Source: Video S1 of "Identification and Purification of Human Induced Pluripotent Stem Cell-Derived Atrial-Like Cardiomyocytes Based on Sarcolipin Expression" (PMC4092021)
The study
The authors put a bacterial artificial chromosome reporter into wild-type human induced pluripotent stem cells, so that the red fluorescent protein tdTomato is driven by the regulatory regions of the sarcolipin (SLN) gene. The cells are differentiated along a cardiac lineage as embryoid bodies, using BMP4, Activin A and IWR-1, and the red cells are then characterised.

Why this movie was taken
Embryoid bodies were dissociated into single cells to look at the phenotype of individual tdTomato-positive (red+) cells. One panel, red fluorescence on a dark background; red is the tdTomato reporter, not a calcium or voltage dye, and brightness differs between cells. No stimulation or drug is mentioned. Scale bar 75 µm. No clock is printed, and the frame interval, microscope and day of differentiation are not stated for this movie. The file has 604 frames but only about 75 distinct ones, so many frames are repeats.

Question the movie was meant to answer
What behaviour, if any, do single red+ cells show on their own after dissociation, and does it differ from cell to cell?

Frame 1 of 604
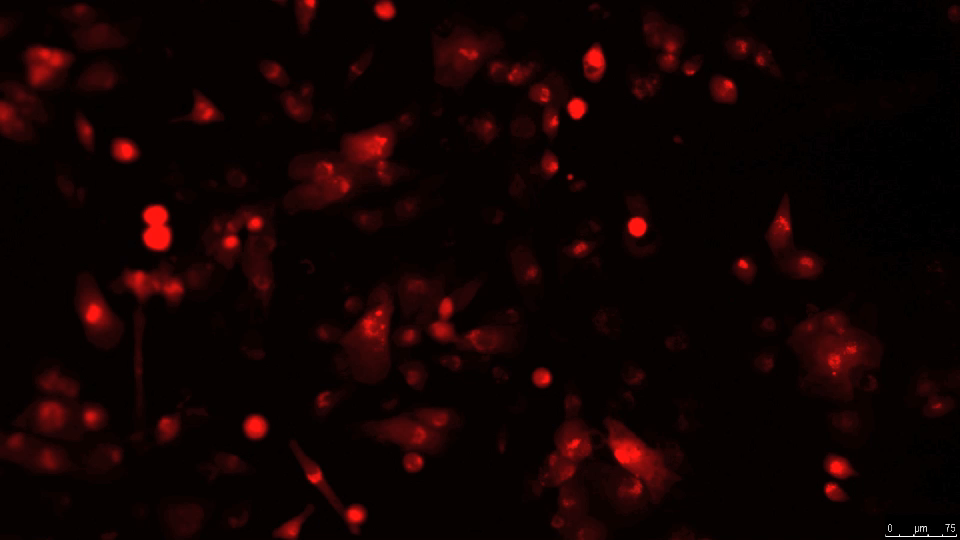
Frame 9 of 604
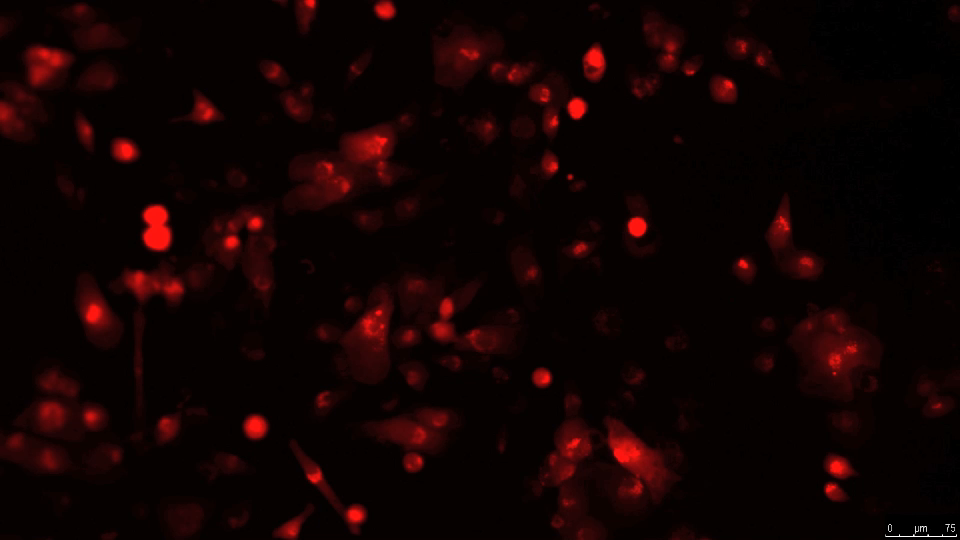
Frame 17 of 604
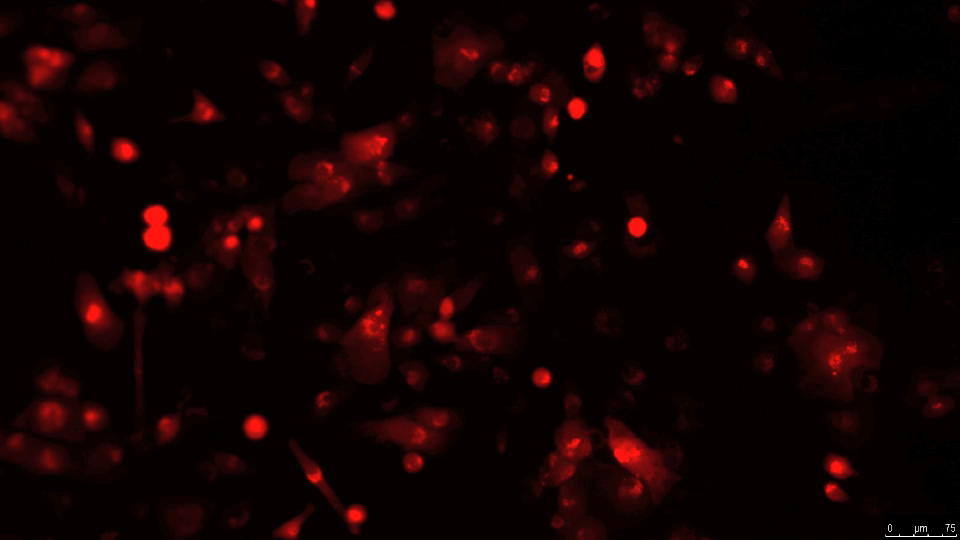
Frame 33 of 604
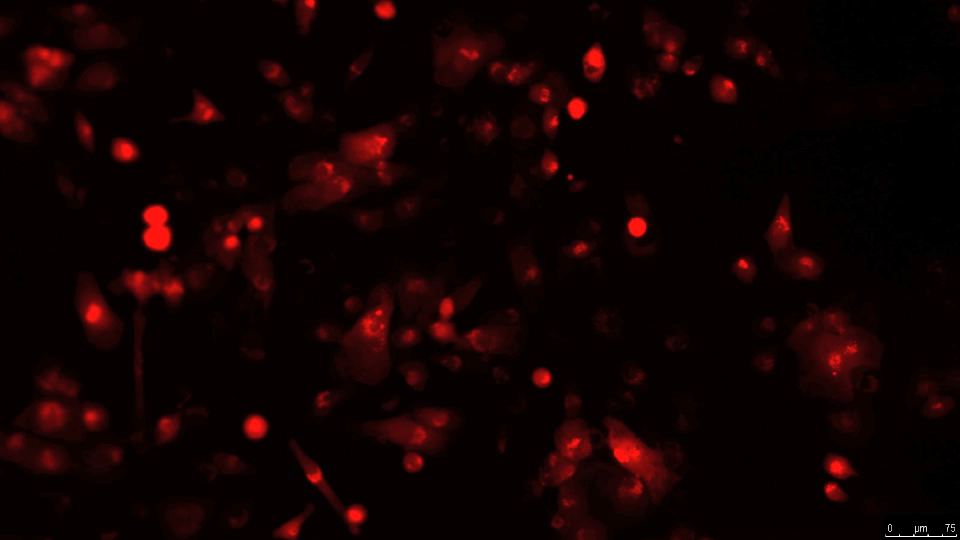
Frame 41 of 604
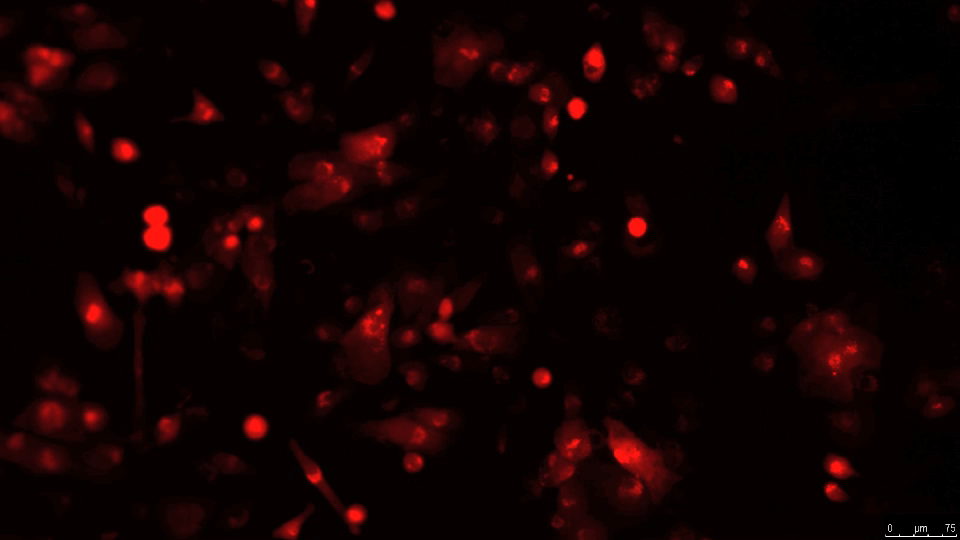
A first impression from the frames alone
Cells with no visible contact share one beat period after dissociation. Replated single cells with independent pacemaking should show scattered rates. Instead, 68 of 94 sampled bright sites (some in the same cell) moved clearly with one period of about 19 file frames, in differing directions, while isolated round cells stayed still, and no second rate was found. Diverging directions argue against stage or focus motion. The inference is that the culture has re-formed a coupled network, perhaps through cells without tdTomato, through thin processes, or mechanically through the substrate. An unmentioned common pacing source would look the same. If coupling is the cause, the movie does not measure the intrinsic behaviour of single red+ cells.

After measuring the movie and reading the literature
"Single" red heart cells beat as one
In a film offered as the beating of single red heart cells, 74 of 130 tracked bright spots clearly beat, all at one rate across about a millimetre, so the film does not show what each cell does alone; a hidden link between cells is likely but was not tested.

The cause cannot be tested in this film: there is no view of unlabelled cells, no coupling blocker and no record of stimulation. What can be tested is whether the red cells beat to their own time. The clear ones do not.

The file holds 75 distinct images, each repeated eight times. Of 130 bright sites, 74 beat clearly, all at 0.4154 +/- 0.0004 cycles per image, or 19.3 file frames. The other 56 do not beat clearly; 29 of them carry a weak trace of the same rhythm. Folding the film on this period gives a fast stroke and a slow return. Because neighbours may drag one another, I kept only sites more than 80 pixels apart. All 21 keep the common rate, and all 21 follow the same slow wander in timing, against 5% in a control with independent drifts. Uneven camera timing could create a shared wander, so the equal rate carries the argument: relative slip over about 31 beats is at most 0.12 cycle.

The motion is cellular. Five rounded cells stay still to 0.006 pixel at the beat frequency. Directions agree only within tens of pixels. No convincing second rhythm was found, though one below 0.1 pixel could be missed.

Two points limit the claim. 'No visible contact' holds only in red, and the patch lies 3-6 pixels from its nearest red neighbour. Onset times differ between sites but show no gradient and no relation to distance, so conduction from a source was not seen.

The likely cause is a re-formed network, perhaps through cells the red channel misses. In Figure S3a 72% of cells are neither red nor troponin-positive, 17% are troponin-positive but not red, and 9% are both; the text introduces the film before any sorting. Fibroblasts can bridge cardiomyocyte networks (PMC3123623), and isolated stem-cell cardiomyocytes vary from 0.44 to 7.2 s (PMC8178324). Hidden pacing remains the main rival: the lack of delay fits it, the word 'spontaneous' in the legend does not.

The paper reports beating; I found no mention of synchrony in the passages read or any figure of it. The principle is known. What remains is a caution about one film: it shows red cells moving with a cardiac rhythm, not the behaviour of single cells. It says nothing direct about the later beat rates of sorted cells.

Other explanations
1. Unmentioned common electrical pacing (~15%, inferred). For: one rate, no directional delay. Against: legend says spontaneous; slow phase wander rms 0.023 cycle, which uneven frame timing could equally produce. Not testable here.

2. Mechanical entrainment through the substrate, field-wide (~5%). For: neighbours within 40 px move alike; some small bodies move late or biphasically. Against: directional agreement is gone beyond 80 px, though this does not strictly exclude triggering by small strains. Passive dragging of some individual sites is likely and lowers the number of beating cells below 74; it cannot explain 21 sites more than 80 px apart beating together unless unseen contracting cells move them.

3. Independent pacemakers with matching or aliased rates (~2%). Rates would have to match to about 0.1% or be exact aliases at all 74 sites; greatest slip 0.12 cycle in ~31 beats. Shared wander alone would not exclude this if camera timing was uneven. Absolute rate unknown.

4. Stage, focus, vibration, compression or loop (<2%): still rounded cells, locally diverging directions and non-identical repeats speak against it.

5. Raster-scan delay: no y trend found, with a wide interval.

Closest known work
Nearest: PMC8178324 (opened in passages). Isolated hESC cardiomyocytes have scattered intervals, clusters share one, and two clusters synchronise on contact. Same principle; differs in deliberate isolation and clusters. Left as new: only that this particular film, labelled single cells, shows one shared rhythm at 74 of 130 sites.

PMC3123623 (opened in passages): cardiomyocyte networks synchronise through fibroblasts, with average delays of 3 ms (one) and 11 ms (two). Same candidate bridge; there it is demonstrated, here inferred.

PMC517946 (opened in passages): two isolated rat myocytes synchronise 90 min after contact.

PMC4710702 (opened in part): Ca2+ synchrony in hiPSC cardiomyocytes from disaggregated EBs, in clusters kept intact on purpose.

PMC4632504 (opened in passages): fibroblast-cardiomyocyte co-culture.

PMC3984432 (opening of abstract only): video tracking of single hiPSC cardiomyocytes.

Searches for substrate-borne mechanical pacing gave no direct match that I opened.

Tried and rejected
Loop or splice: rejected. Conduction wave: no plane gradient and no onset-distance relation, wide interval. Raster delay: no y trend. Second rhythm: none convincing, limited sensitivity below 0.1 px. Brightness-dependent rate: none, means 0.4152-0.4157. Large cells starting earlier than small ones: noticed after the fact on the onset map, not tested, not claimed. Beat amplitude falls with brightness (rho -0.31, p=0.008): confounded by saturation and rounding, not claimed. Absolute beats per minute: frame interval not given.

